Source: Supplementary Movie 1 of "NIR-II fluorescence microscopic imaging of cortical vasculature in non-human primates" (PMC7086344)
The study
The authors build two microscopes, one wide-field and one confocal, that detect second near-infrared (NIR-II, beyond 900 nm) fluorescence, and use them to image brain blood vessels in living rhesus macaques through a glass cranial window.

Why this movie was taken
It belongs to the functional tests of the wide-field microscope. An anaesthetised adult male macaque received the dye indocyanine green (ICG) intravenously (1.43 mg/kg); ICG binds serum proteins and labels the blood inside vessels. Greyscale shows ICG fluorescence (780 nm LED excitation, InGaAs camera, 10 ms exposure), brighter meaning more signal. Single panel, one field of cortex, ~25x water-immersion objective. Being wide-field, it also collects light from above and below the focal plane. The red dashed box, drawn by the authors, marks a region with a capillary chosen for closer analysis. The paper gives 25 frames per second for this imaging; no clock or scale bar is printed, and the depth of this field is not stated.

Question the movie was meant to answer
Can blood flow be followed in individual small cortical vessels, and if so, in which direction and how fast?

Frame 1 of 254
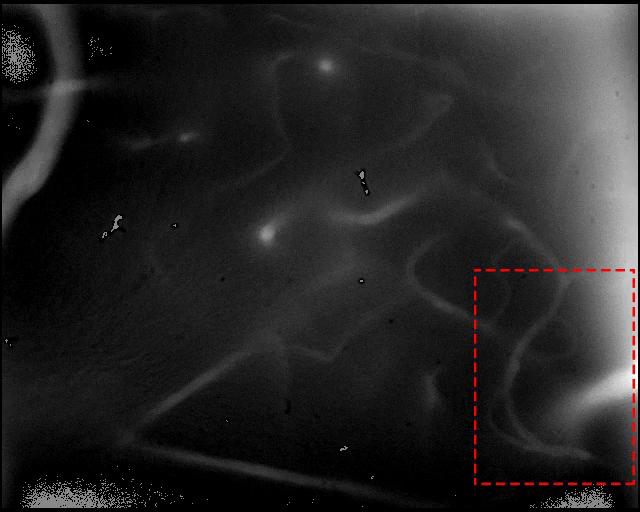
The macaque's cortical microcirculation is carrying blood already labelled with ICG, so vessels of several calibres stand out against darker tissue. In the brain generally, surface arteries feed arterioles that dive into the cortex, capillaries exchange oxygen and nutrients with neurons and glia, and venules drain back to surface veins. ICG rides on plasma proteins, which the blood-brain barrier normally keeps inside vessels, so the signal reports plasma. Red cells take up little dye, and their passage through a capillary should make the plasma signal uneven; tracking those irregularities is how flow direction and speed could be read.

Here a broad vessel is crossed by a thinner one, probably at another depth, while slender, winding vessels loop and branch through the tissue, including the candidate capillary in the boxed region. Compact bright spots are probably vessels turning along the viewing axis, where more labelled plasma stacks up. The diffuse glow beside the boxed region probably comes from a large out-of-focus vessel. The speckled patches look like image-processing artefacts, not blood cells.

The network is perfused with dye, but one still frame cannot show flow, its direction, or which vessels are arterial or venous.

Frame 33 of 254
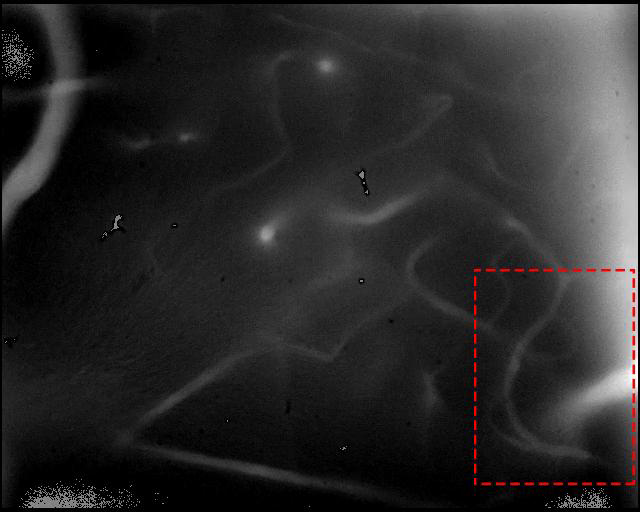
Blood is flowing visibly through the small cortical vessels during these 32 frames, about 1.3 s at the paper's 25 frames per second. Plasma-rich stretches of ICG signal enter the boxed capillary from the vessel leading into the box, pass its midway bead and run on to the curve beside the large out-of-focus vessel; distinct ones pass around 0.4 s and 0.9 s. They cover roughly 70 capillary widths per second, about 0.4-0.6 mm/s if this capillary is 6-8 µm wide, which is a guess because no scale is printed. In mouse cortex under wide-field fluorescence, capillary red cells averaged near 1 mm/s (PMC12081204).

The C-shaped vessel beside the box carries longer bright stretches toward the box, several times more slowly. In the kinked vessel near the middle of the field, a cell-rich dark stretch passes near 0.9 s, from the far limb round the bend into the near limb, which joins the straight oblique vessel.

No dye front enters, so ICG is probably already well mixed. The broad vessel keeps its width while the cortex bobs about twice a second by a fraction of a capillary width, probably with the heartbeat.

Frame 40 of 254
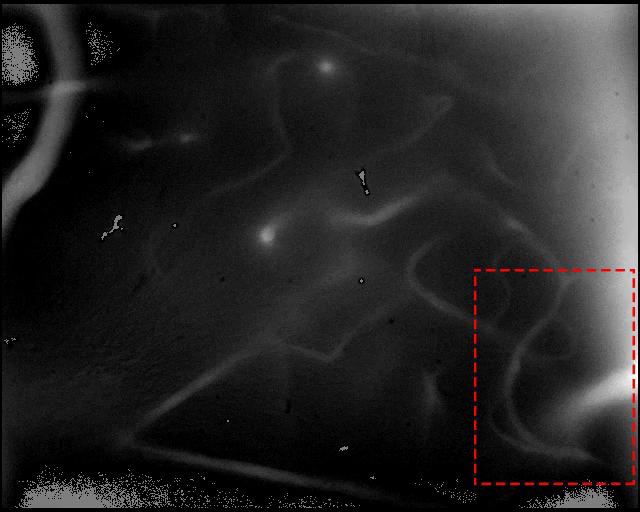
The cortical vessels remain perfused over these 0.28 s, and the broad vessel shows no dilation, constriction or new dye arrival. In the kinked vessel a slightly plasma-rich stretch brightens the far limb and reaches the bend by the end, the same far-to-near order as the earlier pass. The C-shaped vessel also still carries a faint bright stretch toward the box.

The boxed capillary has no stretch distinct enough to follow in this interval. At the pace of the earlier stretches, blood would advance about three capillary widths per frame, so evenly spaced cells would blur together and only an unusually long plasma gap shows the motion. Along the side loop that rejoins the capillary at its curve, short dark gaps move toward that junction, more slowly than blood in the main channel.

The darkest tissue drops at the end and speckles spread at once. The liver clears ICG with a half-life of minutes (PMC6526294), far too slow for this. The whole field shifts by one constant step, so a camera baseline change explains it.

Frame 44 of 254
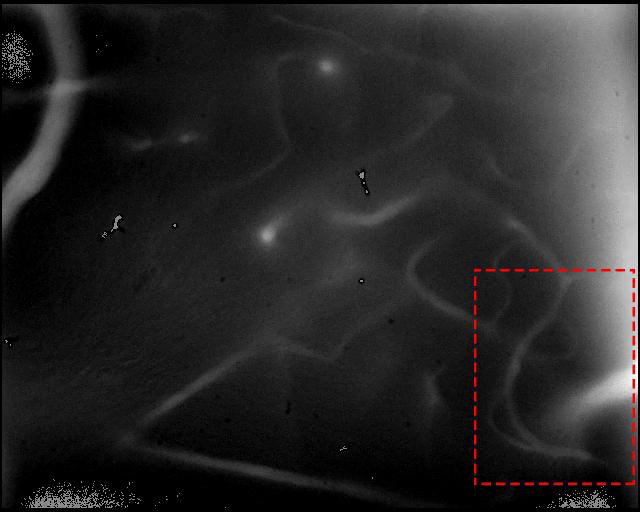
A plasma-rich stretch followed by a cell-rich one passes through the kinked vessel within these 0.16 s, giving its flow a direction. The bend is brightest after one frame, the near limb one frame later, and by then the bend has gone dark; by the end the near limb is dimming while the far limb is filled again. Blood is therefore moving from the far limb round the bend into the near limb, toward the straight oblique vessel, at roughly 45 vessel widths per second. Red cells exclude the dye, so a short cell-rich stretch displaces labelled plasma in a narrow lumen, while in the broad vessel many cells and much plasma average out.

The boxed capillary has no distinct stretch to follow here, but its side loop still carries small gaps toward the junction at the curve.

The darkest tissue regains signal in a single step at the end and its speckles retreat. Vessels and tissue rise by the same amount, so this is the baseline again and not dye or focus.

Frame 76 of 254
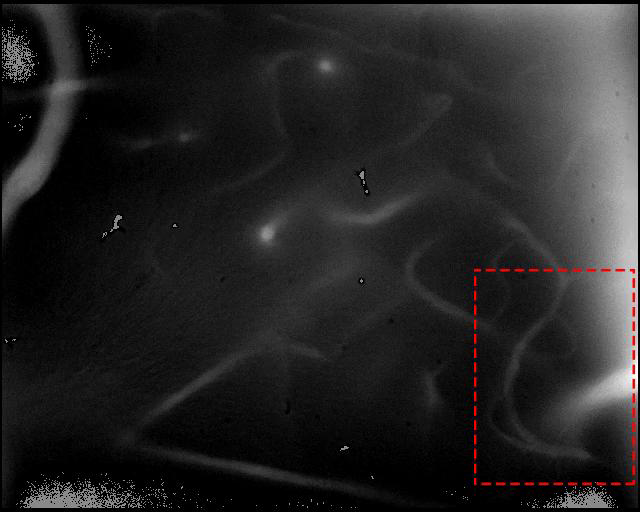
The cortex swings slowly to one side and back during this 1.3 s, with a faster beat about twice a second on top. The slow swing probably follows breathing or the ventilator and the fast one the heartbeat. The broad vessel keeps its width throughout, so this is displacement and not a vasomotor response. The bead on the vessel leading into the box weakens with the displacement, so it is probably a fixed bend changing focus.

In the boxed capillary a plasma-rich stretch crosses the whole length at about 2.4-2.6 s, again from the vessel leading into the box toward the curve beside the large out-of-focus vessel.

The kinked vessel carries two cell-rich stretches. The second dims the far limb first and reaches the bend by the last frame, leaving the near limb as a bright stub; the far limb is already refilling behind it. That travelling order cannot come from the whole vessel slipping out of focus, and it makes a stall unlikely. The C-shaped vessel carries only faint features here, so its pace is hard to judge.

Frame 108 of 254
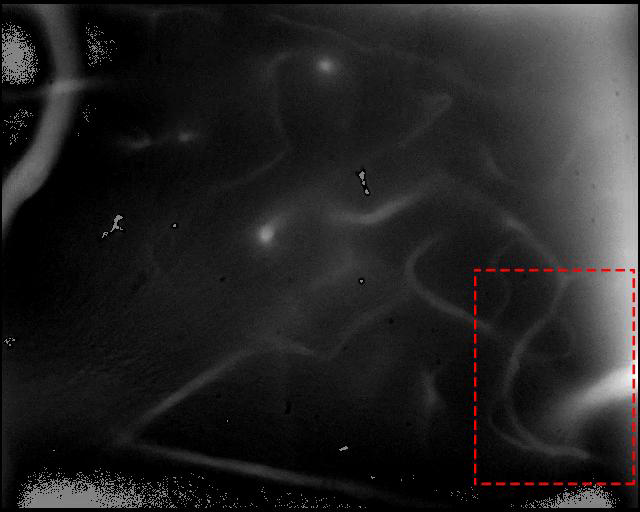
The narrow cortical vessels carry several plasma-rich and cell-rich stretches in this 1.3 s, all in the directions already seen. The cell-rich stretch at the kinked vessel's bend moves into the near limb and clears within about 0.2 s, so the stub was a passing event and not a blockage. Three more follow in the last half second, and the last is at the bend in the final frame, with the near limb still bright ahead of it and the far limb filled behind.

The boxed capillary gives its clearest pass so far: just after the start a bright stretch travels from the vessel leading in, through the midway bead, to the curve beside the large out-of-focus vessel in about 0.3 s. A fainter one crosses just before the end. The midway bead itself stays in place, so it is a bend or overlap that each stretch lights up as it passes.

The C-shaped vessel moves a long plasma-rich stretch toward the box at perhaps a quarter of the boxed capillary's speed, so neighbouring capillaries differ in flow. The broad vessel holds its width, while baseline drift spreads the speckles.

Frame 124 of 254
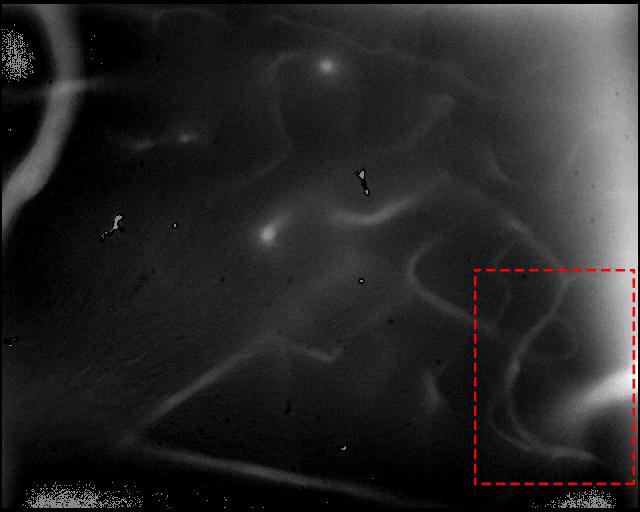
A plasma-rich stretch crosses the boxed capillary in the last quarter second of this 0.64 s, from the vessel leading into the box to the curve beside the large out-of-focus vessel, at its usual pace. A fainter stretch follows and probably accounts for the brighter midway bead in the final frame.

The kinked vessel behaves differently. A cell-rich stretch enters its far limb and creeps toward the bend at perhaps a quarter of this vessel's earlier speed, while the plasma-rich near limb brightens ahead of it. Blood in this one vessel has slowed while the boxed capillary has not. A slow white cell, or red cells packing behind a narrow spot, could do this, but the dye cannot tell them apart.

The broad vessel and compact bright spots shift together by less than a tenth of a capillary width or so, part of the slow, probably respiratory, swing. The dark tissue brightens in the final frame with almost no accompanying movement and by the same amount everywhere, so it is a baseline step; the crisper look of thin vessels then need not be a focus change.

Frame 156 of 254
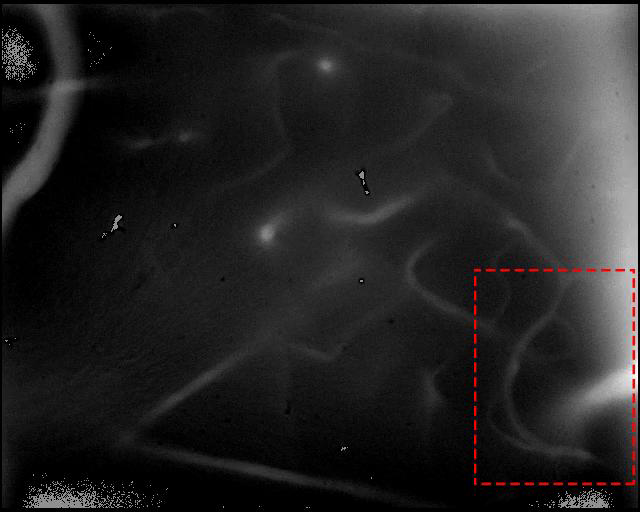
The slow cell-rich stretch in the kinked vessel rounds the bend early in this 1.3 s and clears through the near limb over about half a second. A second one passes faster near the end, again from far limb to near limb. These fades travel along the vessel one part after another, so focus changes do not explain them and the vessel has not closed.

In the boxed capillary a plasma-rich stretch passes the midway bead about 0.8 s into the interval and goes on toward the curve, where it seems to linger. The bead keeps its place as blood moves through it, so it is a bend or overlap. Its strength also varies with the slow movement of the cortex, as a fixed structure drifting through focus would.

The C-shaped vessel sends one plasma-rich stretch toward the box, then a second that barely advances for several tenths of a second, so its flow slows markedly for a while.

The cortex reaches the far point of another swing about 3 s after the last and has largely returned by the end, which fits breathing or ventilation. The broad vessel keeps its width and brightness.

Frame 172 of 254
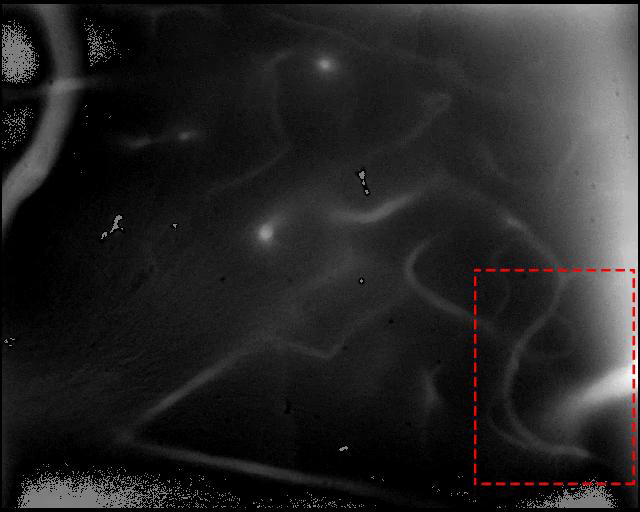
A plasma-rich stretch and then a cell-rich one cross the kinked vessel during this 0.64 s, and every step can be followed. The far limb dims first, then the bend drops out while the near limb shines as a stub, then the near limb dims as the bend and far limb refill, and by the end the whole course is clear. Blood runs from the far limb to the near limb, the same order as in earlier passes. The bright stretch just ahead of each dark one shows that cells and plasma arrive unevenly mixed; clumping of red cells or uneven sharing at an upstream branch could cause this.

The boxed capillary passes a plasma-rich stretch over the first 0.3 s, toward the curve beside the large out-of-focus vessel at its usual speed. The C-shaped vessel has sped up again, and its bright stretch now advances toward the box at about a third of the boxed capillary's pace.

The darkest tissue loses signal partway through in a single step that affects the whole field, so it reflects the baseline and not the vessels. The broad vessel keeps its width.

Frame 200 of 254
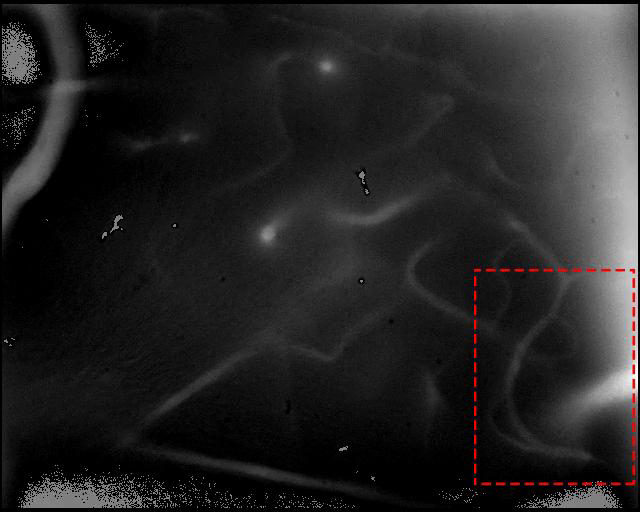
Two cell-rich stretches pass through the kinked vessel in quick succession near the middle of this 1.1 s, about a quarter of a second apart. Each dims the far limb, then the bend, then the near limb, with labelled plasma refilling the far limb behind it. Frames sampled between the two passes can look like signal spreading from the bend back into the far limb, but the consecutive order supports flow from far limb to near limb, as before.

The boxed capillary passes one clear plasma-rich stretch about 0.8 s in, again from the vessel leading into the box toward the curve. The C-shaped vessel delivers a long bright stretch toward the box and then slows, with its next bright stretch only creeping forward by the end.

The cortex ends slightly displaced: the compact bright spots and boxed capillary shift together while small dark specks stay fixed, placing those specks in the optics or camera. This is the rising part of the slow swing that has recurred about every 3 s, probably breathing or ventilation, with heartbeat-like bobbing on top. The broad vessel keeps its calibre.

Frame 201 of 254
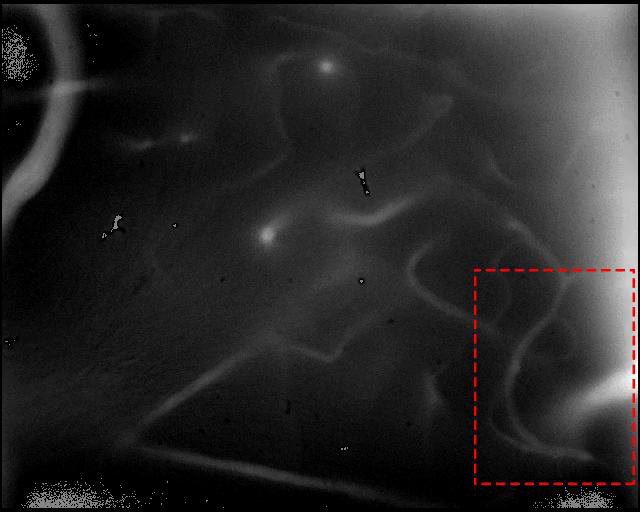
The cortical vessels keep their calibre and filling over this single step of about 0.04 s, too short for arteriolar smooth muscle, which acts over tenths of seconds to seconds, to alter perfusion noticeably. Blood in the boxed capillary, at the pace of its earlier plasma-rich stretches, would advance about three vessel widths, but no distinct stretch is inside it now to show this. The last one has already passed out beyond the curve.

The dark tissue regains signal and its speckles retreat, and the thin vessel crossing the broad one, the side loops and the kinked vessel all become easier to trace. The whole field rises by the same amount while the cortex moves only a few hundredths of a capillary width. A baseline step of the camera therefore explains the clearer view better than refocusing, plasma arriving everywhere at once, or leaking dye.

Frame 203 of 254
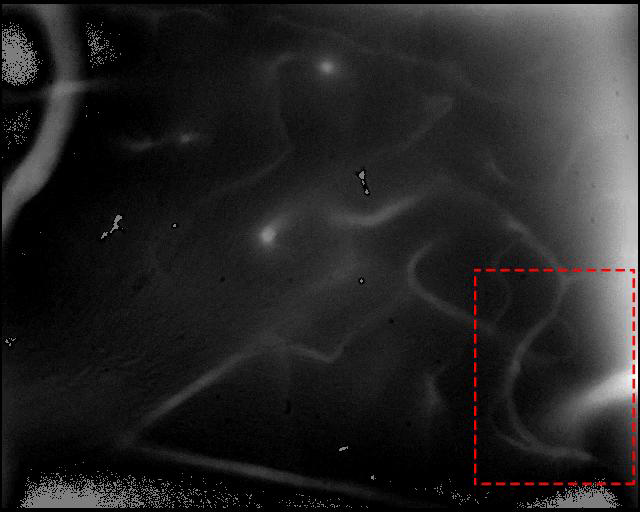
The cortical vessels stay perfused over these 0.08 s, with no change in calibre or path. Two frame steps are too short to expect a visible change in arteriolar tone or dye clearance. The broad vessel and the surrounding tissue dim slightly together, and speckles spread in the darkest tissue on both sides of that vessel. Labelled plasma would not leave vessels and background at once, so a drop of the whole baseline is the likely cause, reversing the rise of the previous step.

The kinked vessel's near limb brightens a little just after its bend does, which would fit plasma arriving in its usual direction, although the change is close to the flicker.

The boxed capillary stays continuous, with its midway bead in place and its side loops faint. At its earlier pace blood would advance about six capillary widths here, but no distinct plasma-rich or cell-rich stretch is passing, so these frames add nothing to the direction and speed already seen.

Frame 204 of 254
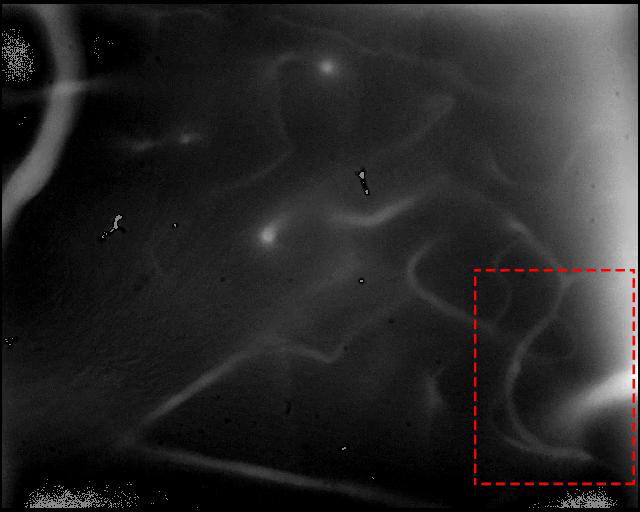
The cortical vessels stay perfused with the same calibre and paths across this single step of about 0.04 s, and no vessel fills or empties. The dimming in the previous note has already reversed: the broad vessel and the tissue around it brighten slightly together, and the speckles retreat sharply. Neither ICG delivery nor clearance would raise vessels and tissue together this fast, so a fluctuating baseline remains the best explanation.

Faint thin vessels, including the loop beside the upper bright spot, are slightly easier to trace. The bright spots barely move, so this is probably the same signal rise and not cortical motion.

The kinked vessel is traceable through its bend and far limb, with no new interruption. The boxed capillary is continuous and its midway bead stays put, as expected of a fixed bend or overlap while blood moves through. No distinct stretch is passing along it in these two frames. In the C-shaped vessel a plasma-rich stretch sits around the bend of the C and has hardly advanced in the past few frames, so flow there is slow just now.

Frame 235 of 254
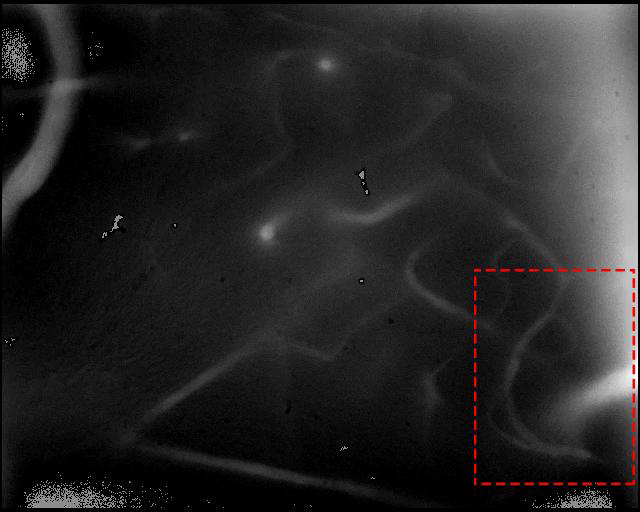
Flow in the C-shaped vessel slows to a creep during this 1.2 s. A long plasma-rich stretch edges toward the box at about a fifth of the speed seen there earlier, without quite stopping. Higher resistance downstream, a slow cell, or a shift of flow into another branch could cause this, and the movie cannot choose among them. The kinked vessel passes only one weak cell-rich stretch, from far limb to near limb, early in the interval.

The boxed capillary carries no distinct stretch for most of this time, which could mean well-mixed blood and not slower flow. In the last frames a new plasma-rich stretch enters it from the vessel leading into the box.

The cortex passes the far point of its slow swing and then drops back quickly, moving the broad vessel, its crossing partner and the bright spots together by about a quarter of a capillary width within 0.3 s. The dark specks stay fixed. Breathing or the ventilator is the probable cause. The beads on the leading vessel and the boxed capillary weaken with the drop, which fits altered focus. The broad vessel keeps its calibre.

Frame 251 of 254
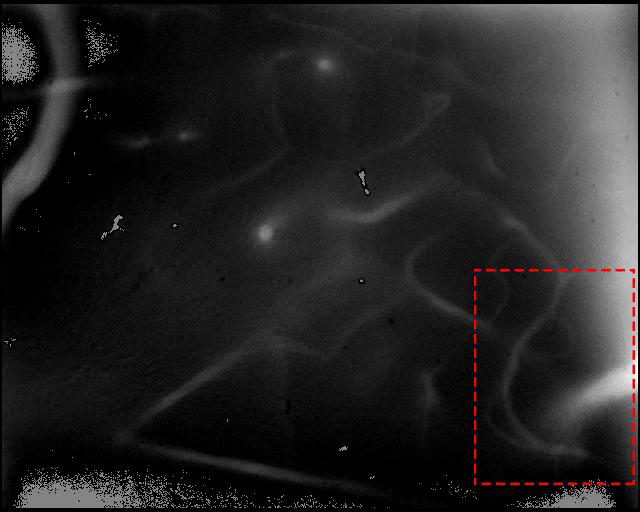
The boxed capillary carries two plasma-rich stretches in this 0.64 s. The one that had just entered crosses from the vessel leading into the box to the curve in about 0.3 s, and a second, stronger one follows and is partway along at the end. Their direction and pace match earlier passes.

The kinked vessel shows another cell-rich passage over the last few frames: the far limb dims first, and by the end the bend and near limb have faded while the far limb has refilled. Blood again runs from far limb to near limb, and the step-by-step order argues against focus as the cause. The plasma-rich stretch in the C-shaped vessel, after its creep, advances more quickly to the edge of the box and then slows again.

The cortex does not swing back here. It stays near the returned side of its slow cycle and drifts a little further the same way, with small heartbeat-like bobs. The broad vessel shows no dilation or constriction. Speckles spread abruptly partway through while vessels stay filled, which fits a baseline drop better than dye clearance.

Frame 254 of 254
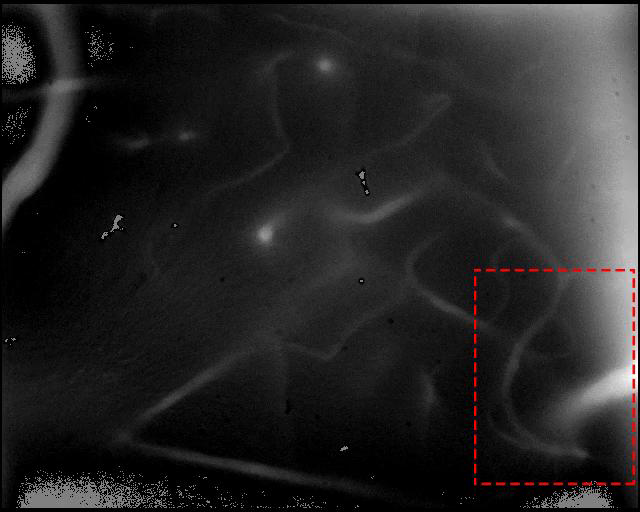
Blood flow continues visibly to the last frame. Over this final 0.12 s the plasma-rich stretch in the boxed capillary moves on from its middle reach into the curve beside the large out-of-focus vessel, with darker, cell-rich blood behind it, so its direction and pace are unchanged. In the kinked vessel the bend refills and the near limb, still dim one frame in, starts to recover, giving a continuous course by the end. That is labelled plasma following the cell-rich stretch from far limb to near limb, and the fade at frame 251 was brief and not a lasting blockage. The thin vessel below the upper bright spot and a side loop of the boxed capillary are also clear, so a small focus change may add to the clarity but is not needed to explain the refilling.

The C-shaped vessel still holds its long plasma-rich stretch close to the edge of the box.

The broad vessel's width has varied by only about 2% over roughly 10 s, with no sustained trend, so there is no sign of a vasomotor response, and no dye loss is obvious.

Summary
The macaque's cortical vessels carry plasma labelled by protein-bound ICG, and red cells, which take up little dye, interrupt that signal in narrow vessels. Throughout about 10 s (254 frames at 25 per second) the network stayed perfused. No dye front entered and no dye loss was obvious, so ICG was probably already well mixed. The broad vessel's width varied by only about 2%, with no visible dilation or constriction. Small vessels showed flow directly. About eleven plasma-rich stretches crossed the boxed capillary, all the same way, and more than ten cell-rich stretches crossed the kinked vessel from far limb to near limb. A C-shaped vessel ran toward the box more slowly, and at about 8.2-9.4 s it crept. The cortex moved continuously: a slow swing of about a third of a capillary width every 3.1 s (about 19 per minute), probably breathing or ventilation, with a beat about twice a second, probably the heart. Speckles in dark tissue followed jumps in the camera baseline, not blood.

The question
Yes, for some vessels. In the boxed capillary, blood enters from the vessel leading into the box and leaves past the curve beside the large out-of-focus vessel. Clear examples are frames 77-86, 118-125, 156-163 and 247-254. It covers about 70 capillary widths per second, roughly 0.4-0.6 mm/s if the capillary is 6-8 µm wide; no scale is printed, so the absolute speed is uncertain. In mouse cortex, wide-field imaging gave mean capillary speeds near 1 mm/s (PMC12081204). The kinked vessel flows from far limb round the bend to near limb (frames 40-46, 72-80, 158-170) at about 45 widths per second, slower around frames 120-130. The direction comes from following irregularities through consecutive frames; sparse frames hide it. Wide or out-of-focus vessels, including the broad one, gave no trackable stretches.

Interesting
First, neighbouring capillaries run at different and changing speeds. The C-shaped vessel slowed to about a fifth of its faster pace around frames 204-235, and the kinked vessel slowed around frames 120-130 while the boxed capillary passed a stretch at full speed. Flow may be redistributed between branches, or a slow white cell may raise resistance in one. I am confident of the slowing, not of the cause. Labelling white and red cells separately would test it.

Second, most cell-rich stretches in the kinked vessel follow a plasma-rich one (frames 41-45, 160-168). Uneven sharing of cells at an upstream branch, or cells queuing behind a slow one, could produce this. I have moderate confidence in the pattern. Imaging the upstream branch with labelled red cells would show where the uneven mix arises.

Third, the side loop meeting the boxed capillary at its curve carries gaps toward the same junction at about 0.4 of the main speed. It may be a parallel route sharing the capillary's blood. I am fairly sure of the direction, but wide-field imaging overlays depths, so a confocal stack is needed to show that the two connect.

